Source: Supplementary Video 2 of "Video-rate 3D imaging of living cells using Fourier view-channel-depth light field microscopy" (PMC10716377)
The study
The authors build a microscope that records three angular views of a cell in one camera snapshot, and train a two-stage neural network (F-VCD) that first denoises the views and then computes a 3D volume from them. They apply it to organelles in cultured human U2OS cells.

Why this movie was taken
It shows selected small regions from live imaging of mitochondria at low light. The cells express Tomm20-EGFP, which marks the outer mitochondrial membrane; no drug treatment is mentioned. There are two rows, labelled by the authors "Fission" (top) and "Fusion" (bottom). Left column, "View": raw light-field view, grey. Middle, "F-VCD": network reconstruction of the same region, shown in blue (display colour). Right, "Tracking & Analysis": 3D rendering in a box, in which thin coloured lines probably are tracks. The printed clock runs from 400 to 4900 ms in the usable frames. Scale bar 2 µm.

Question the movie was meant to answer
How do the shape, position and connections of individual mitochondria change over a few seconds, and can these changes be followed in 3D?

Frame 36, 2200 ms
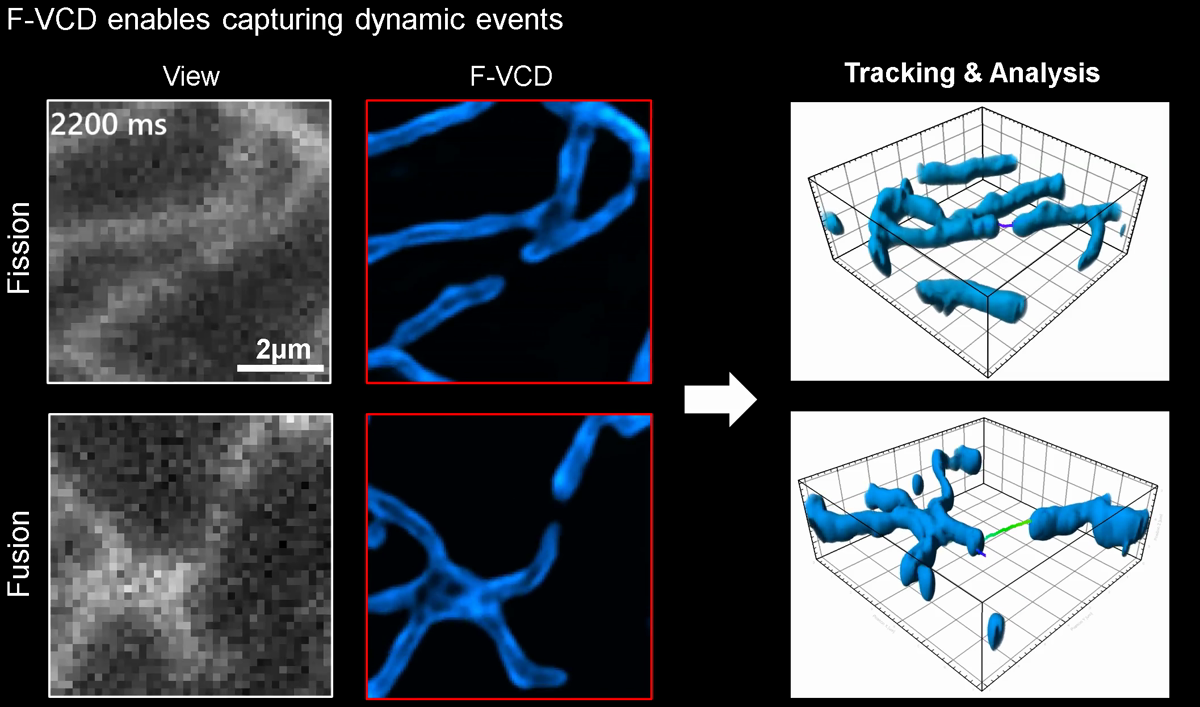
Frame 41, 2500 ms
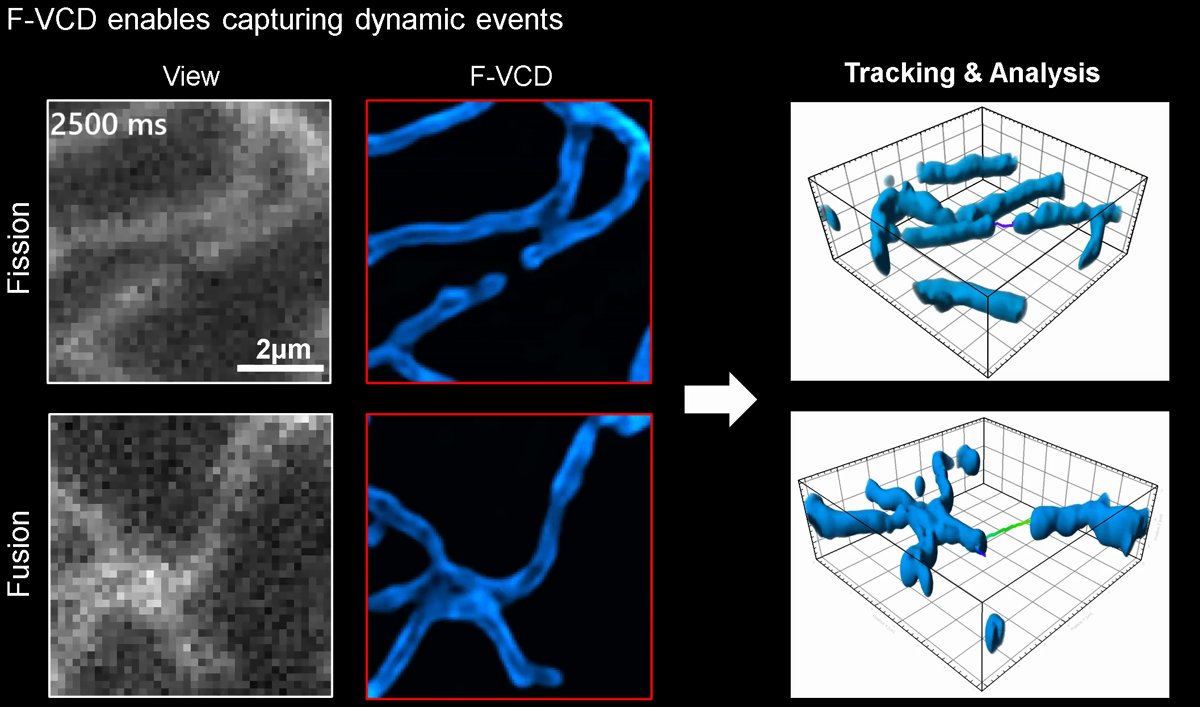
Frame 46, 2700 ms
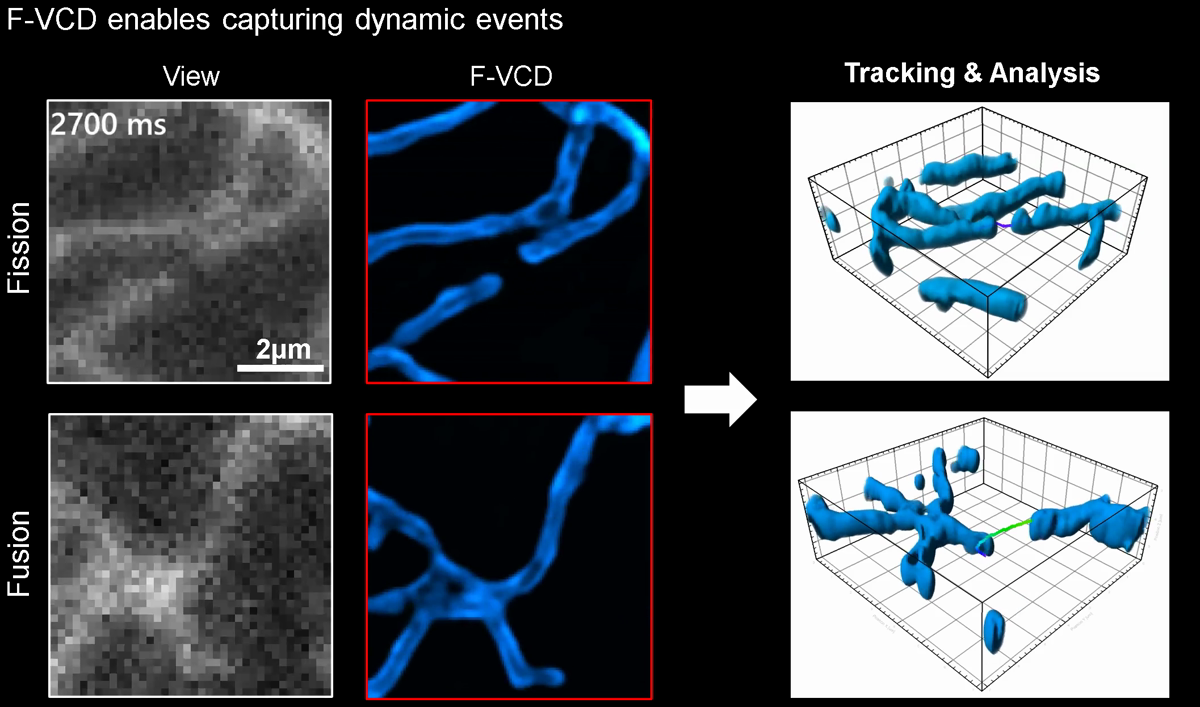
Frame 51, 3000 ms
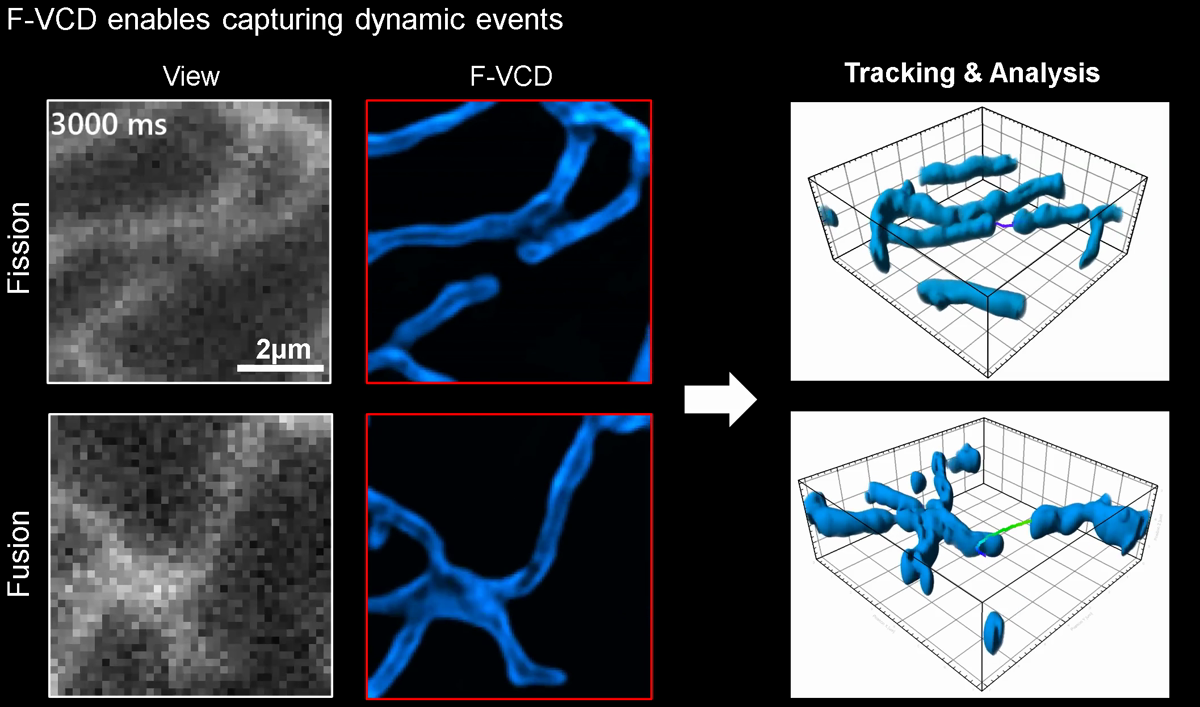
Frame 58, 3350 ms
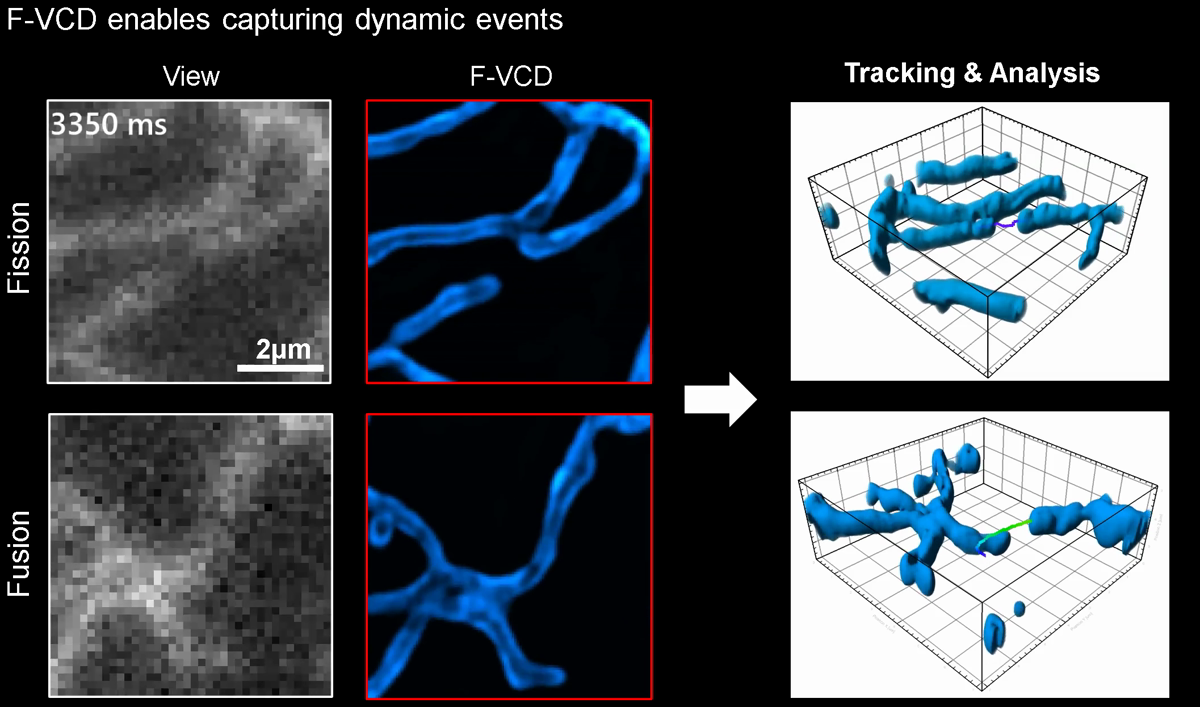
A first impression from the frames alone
The join keeps a memory: the later swelling and dense Tomm20 spot lie close to the partner's original tip, with a narrower stretch beside it toward the hub. Seen in frames: a thin neck bridges the gap at 2300 ms, just beyond the partner's blunt tip. At 2450-2500 ms a width step remains there. From about 3200 ms a swelling and bright spot develop, and at 4750-4900 ms they sit at roughly the old tip position with a slimmer stretch on the hub side. My notes treated the swelling as a separate event on the partner; its position suggests it belongs to the join. Established: outer-membrane fusion, inner-membrane fusion and matrix mixing are separable steps, and Tomm20 reports only the outer membrane. Inference: the two tubules may be joined only at the outer membrane, overlapping and sliding past one another, or holding back membrane or docking machinery. Freely mixing membrane would be expected to smooth out.

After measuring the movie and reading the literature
Thick, bright stretch grows beside a mitochondrial join
In the one joining event filmed, about half a second after a thin mitochondrial arm met a thicker mitochondrion, the thicker one widened and gained outer-membrane signal near its former tip, but more than half of the difference between the two was there before they met.

What could not be tested comes first: there is 1 fusion, in 1 movie, with one raw view and one outer-membrane marker. No cause can be assigned.

A slender arm of a branched mitochondrion grows up to a thicker, blunt-ended neighbour and joins it. The first reader saw a later swelling and dense Tomm20 spot near the old tip, and read it as a memory of the join, perhaps outer-membrane-only fusion.

The thickening is seen. In the reconstruction the partner widens from 26.7 to 33.3 px (0.62 to 0.77 µm) at about frame 53. The raw view brightens there from 70.7 ± 2.0 to 95.8 ± 2.2, while stem, arm and field mean change little. It starts roughly 0.5-0.8 s after the first bridge.

The position is less certain. In the reconstruction the spot sits 0.44 µm behind the former tip and 0.65-0.9 µm from the neck; it stayed put as the neck moved hubward, and the widest point shifted away. The raw view is kinder to the first reader: its gain is broad, is highest near s = 80-90, covers the old tip (s = 90) and fades across the neck. 'Close to the old tip' therefore holds; 'belongs to the join' does not follow.

More than half of the raw step was there before contact: the partner was already 1.54 times brighter than the arm, rising to 1.97. The slim hub-side stretch has about arm calibre. So much of the 'memory' is the meeting of two unequal tubules; a further gain on the partner is the new part.

Is such a gain special to fusion? One site was found in 10.9 µm after joining, none in the fission row or before contact, but only about 0.3 would be expected in each. In the other movie such gains occupy 2.4% of stationary tubule length, about 3.2 sites per 100 µm, not inspected singly. Chance within 1.5 µm of a join is then about 5% (inference), weak for one event picked by eye. An overlapping second tubule or a fold remains possible, since pockets and double lumens appear, and such fine detail depends on the network.

The 3D rendering follows the reconstruction about 27 frames late, so it is no independent check.

The paper follows this event up to joining and shows the wide-to-narrow junction in Supplementary Fig. 9b without comment. Focal swelling is a known kind of mitochondrial shape change; only its timing after this one join is new. Verdict: a real local thickening near the join; the proposed mechanism is untested by Tomm20 and not supported.

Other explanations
1. A second tubule, or a fold of the same one, overlapping in projection: about 20%. For: side pockets and double lumens at frames 55-65 and 79-88; more raw signal at constant field mean. Against: no second free end is resolved. The three raw views would decide; the movie gives one.
2. Reconstruction artefact for fine structure (sharp spot, pocket, hollow walls, exact spot position): about 50% for those details, under 5% for the broad gain, which the raw view shows.
3. Outer-membrane-only joining, sliding overlap or retained docking machinery: about 7%. For: the raw gain spans the old tip, and the step grew. Against: in reconstruction the spot did not follow the neck when it moved hubward, and the widest point moved away. Tomm20 cannot report inner-membrane fusion or MFN2.
4. Docking without fusion: open. The bridge reaches arm-like signal, but continuity below about 180 nm is not shown.

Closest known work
Nearest: PMC10716377 (opened, passages and figures): same event; shows approach, joining and the wide-to-narrow junction. Left as new: only the later thickening, in 1 event.
PMC13627768 (opened, passages): review of pearling as rapid, often reversible shape change, noting that a focal swelling may resemble one pearl. Same kind of shape change; no tie to a join in the passages read.
PMC4929004 (opened; only the abstract passage came back): mitofusin docking ring around extended contacts and local outer-membrane fusion at the edge, yeast in vitro, cryo-ET. Differs in system and scale; no docking protein is labelled here.
PMC2912852 (opened, passages): respiratory complexes stay patterned after fusion while outer-membrane and matrix proteins mix homogeneously; hours scale, so no test at seconds.
PMC3486901 (search abstract only): tip-to-tip and tip-to-side fusion as dominant reactions.

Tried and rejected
Bleaching or gain drift: field mean unchanged. Network invention of the broad gain: rejected, present in raw. Gain strictly at the neck: not supported in reconstruction, but raw blur does not exclude overlap with the old tip and part of the neck. 3D panel as an independent check: rejected, lags about 27 frames. Controls: 1 site of at least 25% in 10.9 µm of the fusion row after joining, 0 in 9.3 µm of the fission row, 0 in 9.7 µm of the fusion row before contact over a shorter interval; at the movie 1 rate about 0.3 would be expected in each, so the zeros carry little weight. In the pixel difference map of the reconstruction, 7.6% of tubule pixels rose as much as the spot or more, mostly by motion (inference); hence stationary skeletons. Searches found nothing on calibre after fusion.

